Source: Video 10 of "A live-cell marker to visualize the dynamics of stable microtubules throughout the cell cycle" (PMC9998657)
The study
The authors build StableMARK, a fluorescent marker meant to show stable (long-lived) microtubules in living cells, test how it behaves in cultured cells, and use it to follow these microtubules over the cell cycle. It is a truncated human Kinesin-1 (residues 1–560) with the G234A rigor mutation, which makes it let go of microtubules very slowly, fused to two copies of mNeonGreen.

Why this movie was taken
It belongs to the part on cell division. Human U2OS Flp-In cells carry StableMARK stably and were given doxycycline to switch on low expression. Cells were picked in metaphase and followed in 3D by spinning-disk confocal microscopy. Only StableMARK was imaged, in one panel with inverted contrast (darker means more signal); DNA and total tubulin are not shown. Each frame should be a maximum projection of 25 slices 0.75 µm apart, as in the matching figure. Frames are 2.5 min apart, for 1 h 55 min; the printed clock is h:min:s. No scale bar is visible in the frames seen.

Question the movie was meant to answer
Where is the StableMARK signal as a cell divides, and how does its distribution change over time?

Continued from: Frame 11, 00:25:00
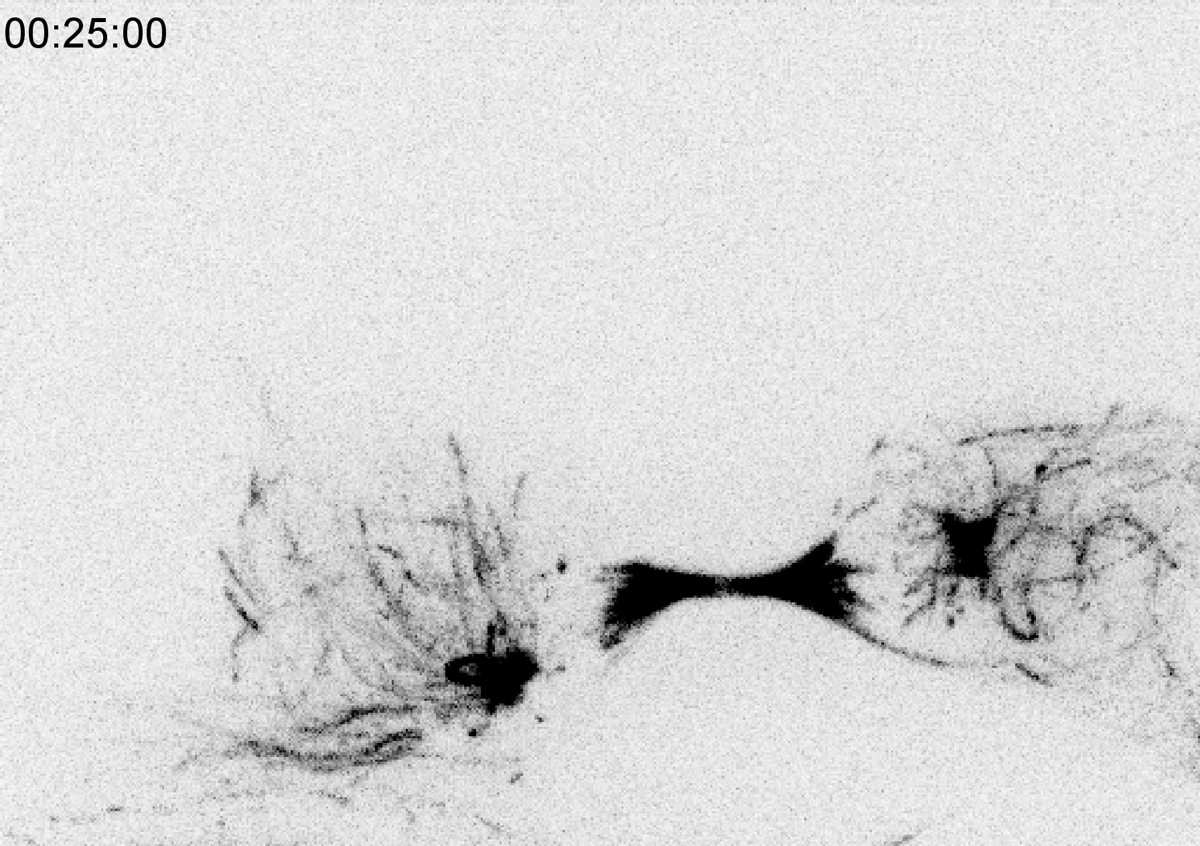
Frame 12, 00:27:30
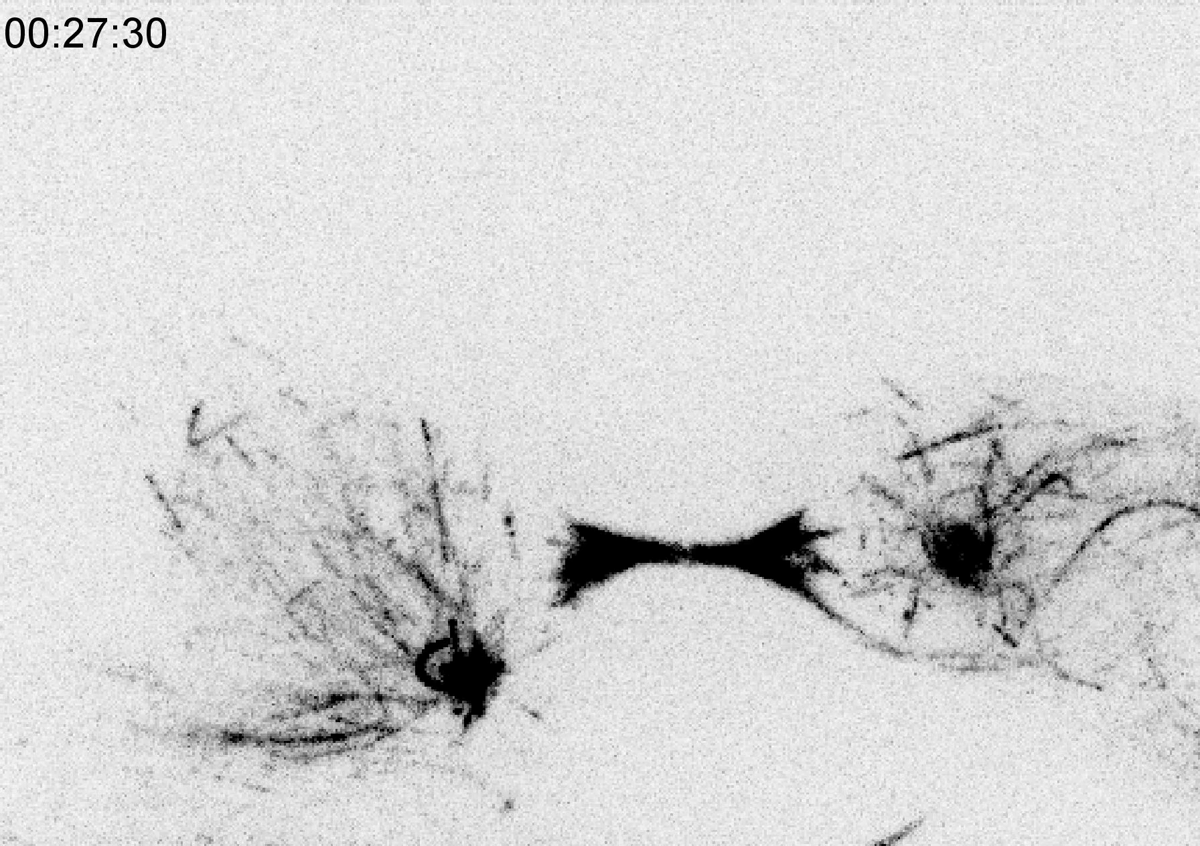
The daughters' separation slows while each builds out its interphase-like array. The pole masses move only about 4–5% farther apart, against about a tenth in the previous interval, yet the intercellular bridge lengthens by a similar amount and its waist thins by roughly another tenth. The bundle is therefore still being drawn out around its persistent pale central point, an early midbody-like arrangement. The bridge also swings sideways, its waist moving about three times as far off the line between the poles, so the daughters' pulls are probably uneven.

In the daughter with the compact pole, StableMARK-labelled filaments reach farther from the bridge, consistent with continued respreading. In the other, the block-like pole mass becomes rounder and fuzzier, surrounded by short filaments and a long arching one. Spindle remnants are probably still loosening around a centrosome that organises new microtubules, some already long-lived enough to hold marker.

The loop at the compact pole opens into a broad hook, as a bent stable bundle would when partly released. The thinner straight rod persists beside it, so a centriole-linked origin for that rod remains possible.

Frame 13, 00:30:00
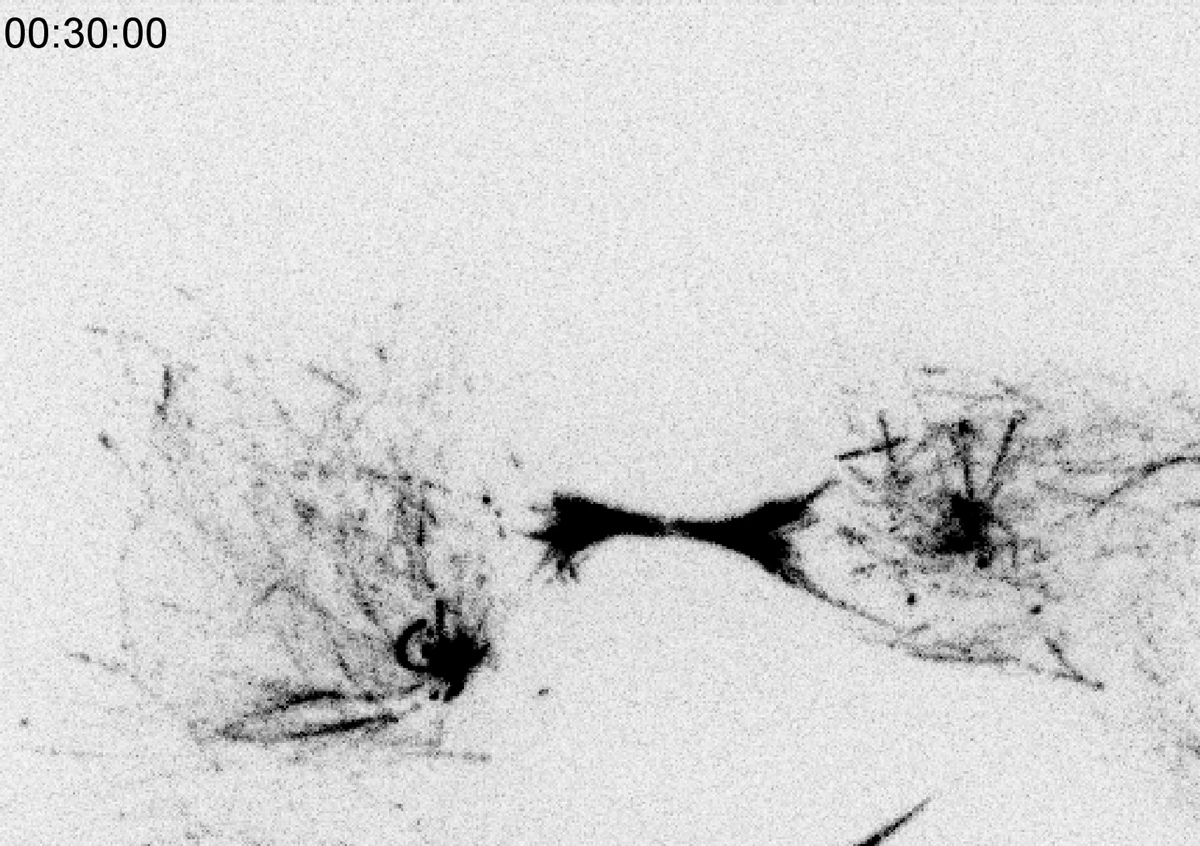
The daughters' separation stays slow while the intercellular bridge matures. The pole masses move about 4% farther apart, and nearly all of this opens between the bridge waist and the daughter with the looser pole, so the bridge ends up relatively nearer the compact pole. The bridge itself barely lengthens, but its waist thins by about another tenth and its pale point is now a distinct break in StableMARK, which further supports a midbody overlap where dense crosslinkers limit binding or detection. Continued compaction of the bundle would fit reports that the central spindle tightens and becomes less dynamic toward telophase (PMC8500333).

The bridge ends remodel differently. On the compact-pole side, the solid wedge shortens into fine splayed tips, probably as less-bundled microtubules depolymerise. On the other side, it splits into two prongs, perhaps bent around the re-forming nucleus.

The looser pole mass shrinks and pales further, leaving straight rods projecting from it, consistent with continuing loss of spindle remnants. The hook and rod at the compact pole persist almost unchanged, although filaments around them rearrange and reach farther outward, so this pair is unusually long-lived.

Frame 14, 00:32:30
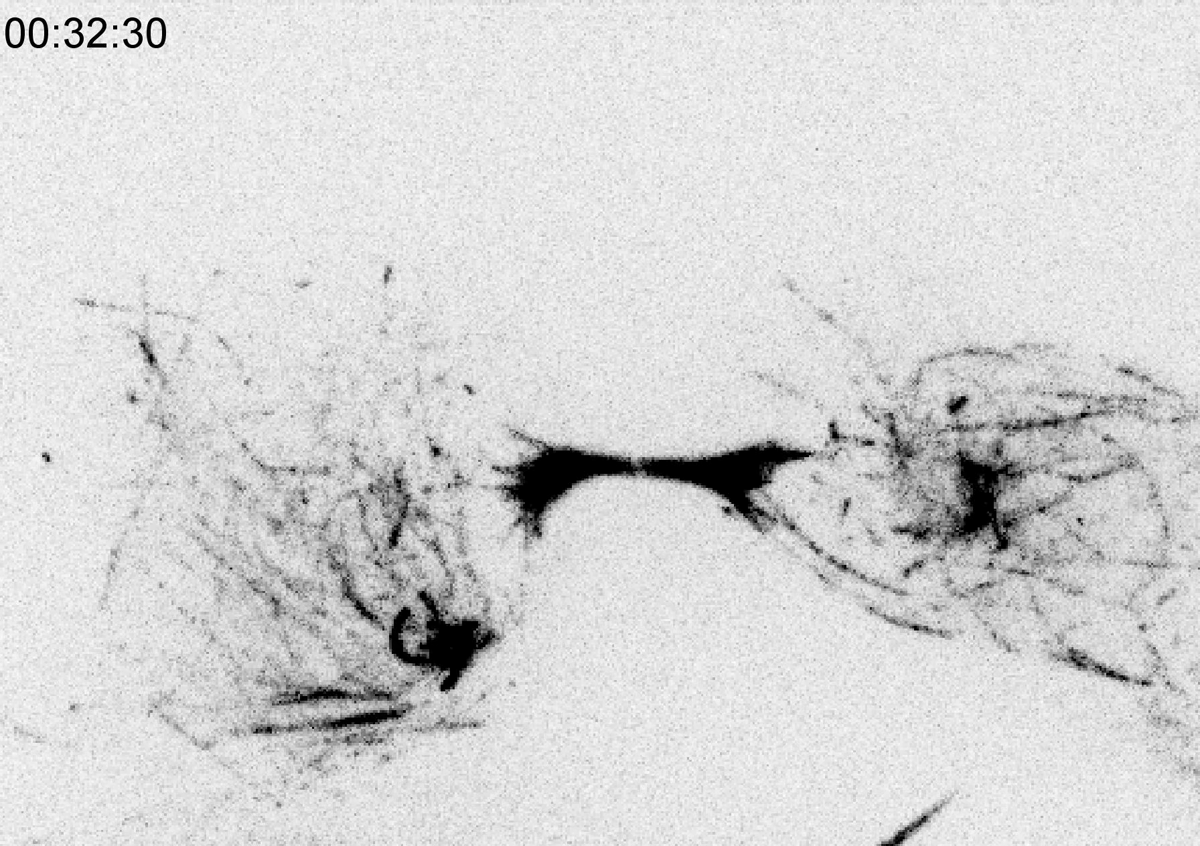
The intercellular bridge is swinging sideways as the daughters pull on it unevenly. The pole masses move about 4% farther apart, but the bridge shifts more, so its waist now lies roughly two-thirds farther off the line between the poles. It lengthens by about 4–8%, roughly in step with the poles, while keeping its thickness and its central StableMARK break, so it behaves like a crosslinked bundle that is both carried and drawn out. Respreading daughter margins probably do the pulling, although the unlabelled cell edges cannot confirm this.

The daughter with the looser pole changes fastest. The straight rods projecting from its pole mass are largely gone, leaving short pieces, while long, gently curved filaments now reach into its periphery. Rods may have depolymerised, broken or reoriented; released marker and newly stabilised microtubules probably both feed the interphase-like array. The long filament running from its bridge prong separates into two strands, as a bundle coming apart would.

In the other daughter, the hook persists and the rod only tilts, reinforcing their long life.

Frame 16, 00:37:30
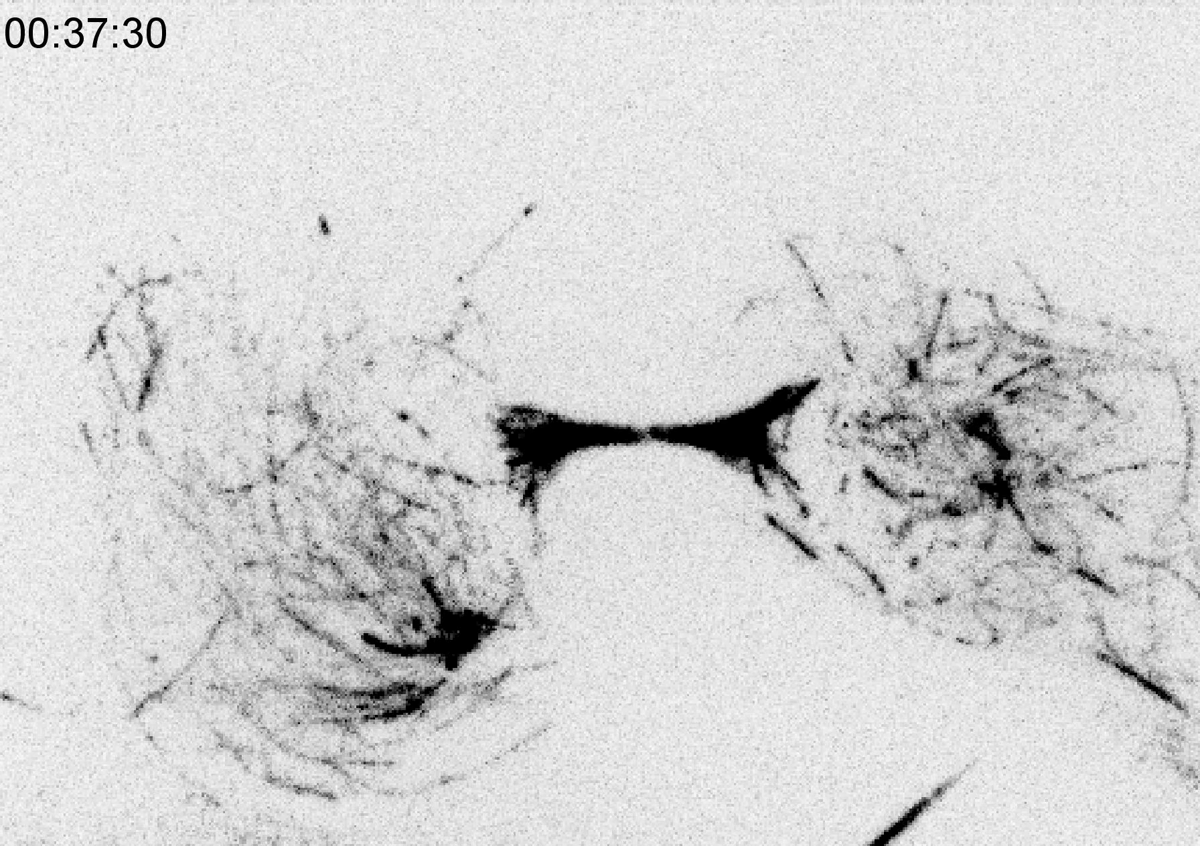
The daughters have almost stopped separating, while the intercellular bridge is still drawn out and their stable microtubules keep being remodelled. The pole masses end only 2–3% farther apart, and the bridge's sideways swing slows but continues. The bridge nevertheless lengthens by about 5–10%, partly through one outward-reaching prong, and its waist thins further, so the bundle is still being compacted or stretched. Its central StableMARK break persists, as expected of a maturing midbody, but its ends loosen: on the compact-pole side the wedge becomes paler and frayed at its tip, and on the other side one prong bends outward while the other splays.

The long strands from that second prong to the cell margin are now short, separate segments. Severing enzymes such as spastin or katanin, breakage under tension, or patchy marker loss could each explain this.

In the looser-pole daughter, the pole mass splits into two small foci by 37.5 min among short, curved filaments, perhaps separated centrosomal and spindle remnants. At the compact pole, the hook holds until 35 min, then opens into a gently curved arm beside the persistent rod. This supports an elastic, long-lived bundle released from confinement, although tilting could exaggerate its straightening in projection.

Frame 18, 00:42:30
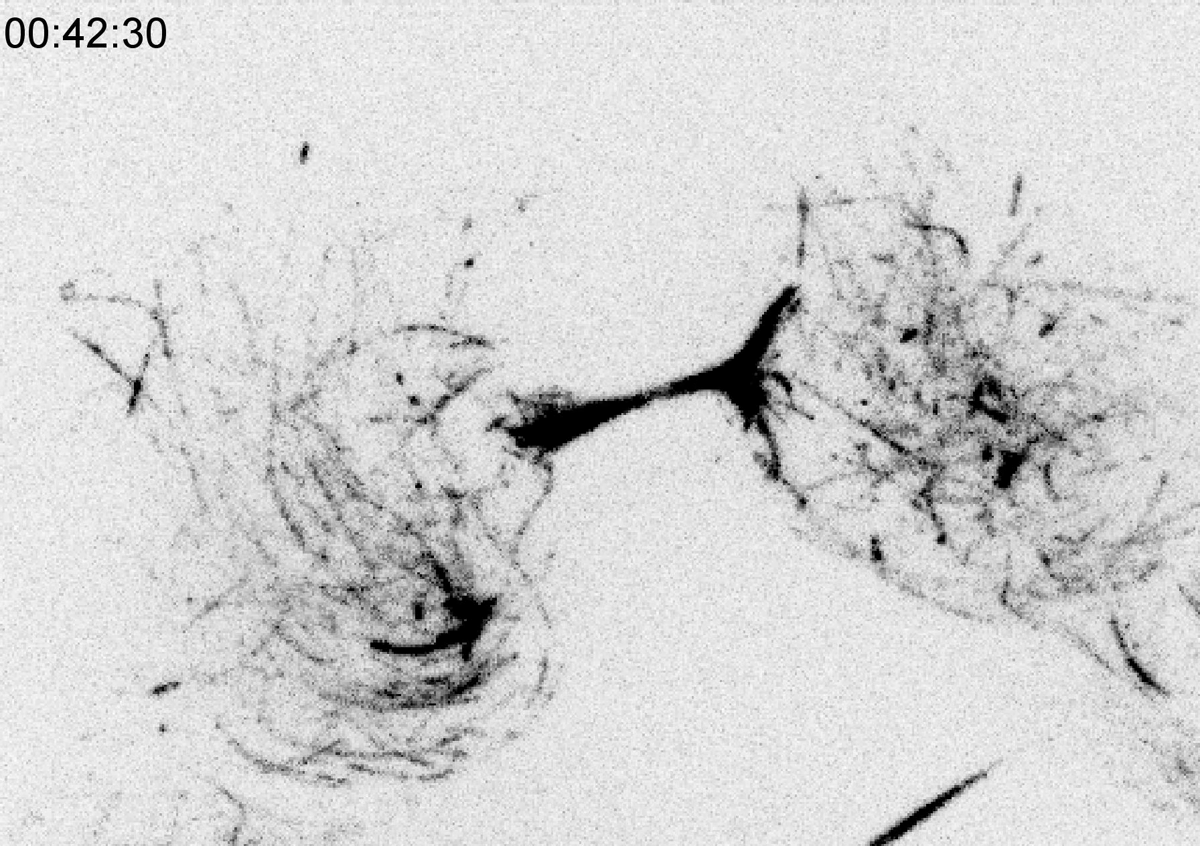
The daughters no longer separate, but they keep reorienting the intercellular bridge. Pole spacing is essentially unchanged. The bridge first shifts sideways almost level, then pivots by about 10–15° between 40 and 42.5 min as its looser-pole end swings farther and the outer prong there bends sharply. The connected bundles are probably levered by that daughter's moving cortex, but the cell edges are unlabelled.

The bridge stays densely marked, yet its central StableMARK break partly fills in by 40 min and is still a fainter, thin paler zone at 42.5 min. Oblique viewing of the tilted midbody may hide the gap, although new marker binding there is possible. On the compact-pole side, the splayed tips gather into a narrower wedge, so fraying is not simply progressive loss.

Nearby filaments arch around a rounded pale area, probably the re-forming nucleus. In the looser-pole daughter, the two foci persist while filaments around them are reshuffled. The thick arm and rod at the compact pole also persist; the rod looks slightly paler, which focus or orientation could explain as easily as loss of polymer or marker.

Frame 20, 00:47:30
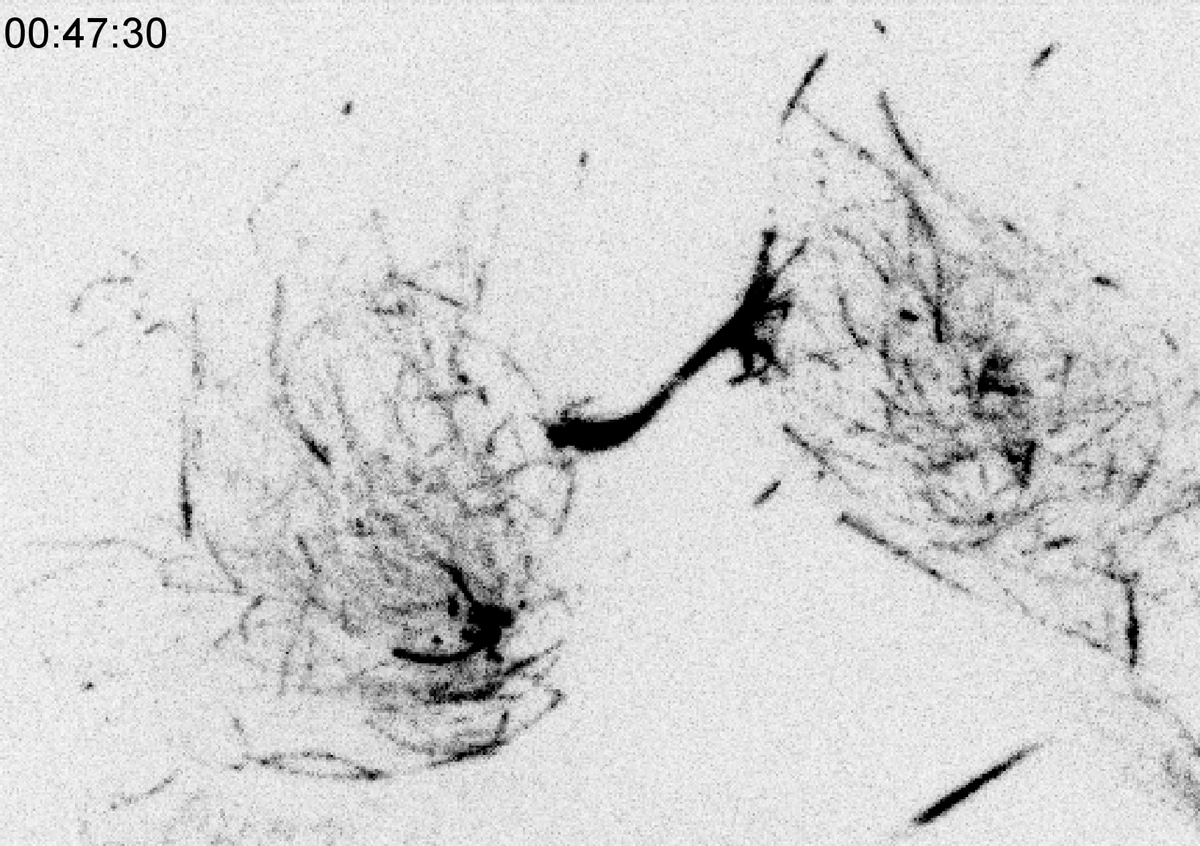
The daughters keep levering the intercellular bridge, which first pivots and then bends. By 45 min its straight shaft has turned about another 10°, and the sharp kink at the outer prong largely straightens as shaft and prong align. By 47.5 min the looser-pole half is steeper still while the compact-pole half lies nearly level, so the bend now sits beside the waist. Pole spacing and bridge length barely change, which favours uneven cell movement over midzone sliding. The crosslinked bundle probably flexes elastically, perhaps most easily at its thin waist, where the midbody break turns pale again, so its partial filling was brief.

On the looser-pole side, the strand running along the margin detaches and the bridge end splays into short prongs, probably by depolymerisation or severing. Longer StableMARK-labelled filaments now reach outward in that daughter as its two foci grow diffuse, and filaments overlie the other daughter's presumed nucleus, so both interphase-like arrays are filling in. The compact-pole arm and rod both remain densely marked.

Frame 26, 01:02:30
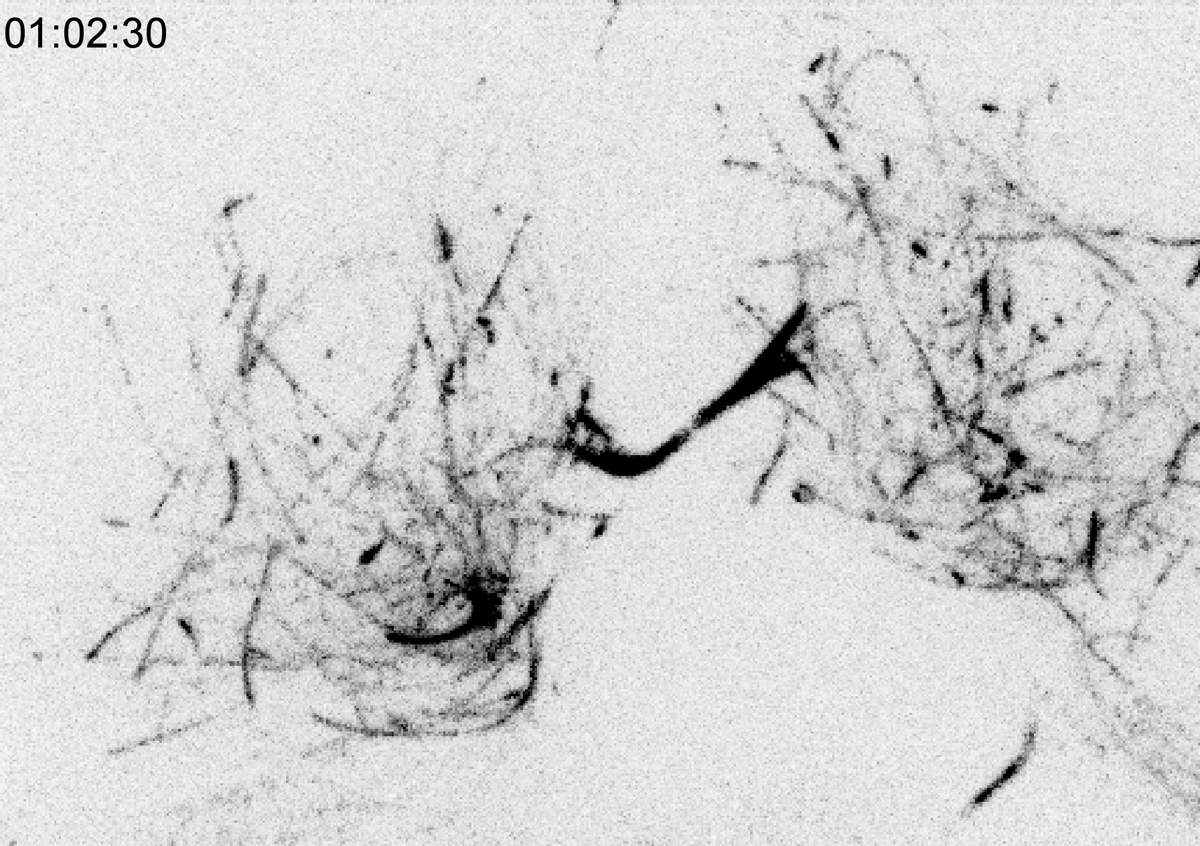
The daughters now change mainly their interphase-like arrays, while the intercellular bridge persists as a bent, stable bundle. Pole spacing changes little. The bridge keeps roughly the same length along its curve, but its compact-pole half curls into an upturned hook, mostly by 55 min. Reorienting daughters probably flex it without pulling it longer.

The StableMARK break at the waist becomes steadily paler while the bundle on either side stays dense, so marker is lost or excluded mainly at the presumed overlap. Crosslinked midbody microtubules seem to be holding. On the looser-pole side, most fine prongs disappear, leaving a cleaner fork; less-bundled ends probably depolymerise or are severed.

Both arrays become sparser but more distinct, with long, curved filaments following the margins and crossing pale central areas. Short-lived polymer may be lost while marker concentrates on the stabilised subset, although bleaching could contribute, since a marked bundle outside the two daughters fades as well. The looser-pole foci break into short pieces. At the compact pole, the rod thins and shortens from 52.5 min and is no longer recognisable by about 57.5 min, having reoriented or depolymerised, but the curved arm persists.

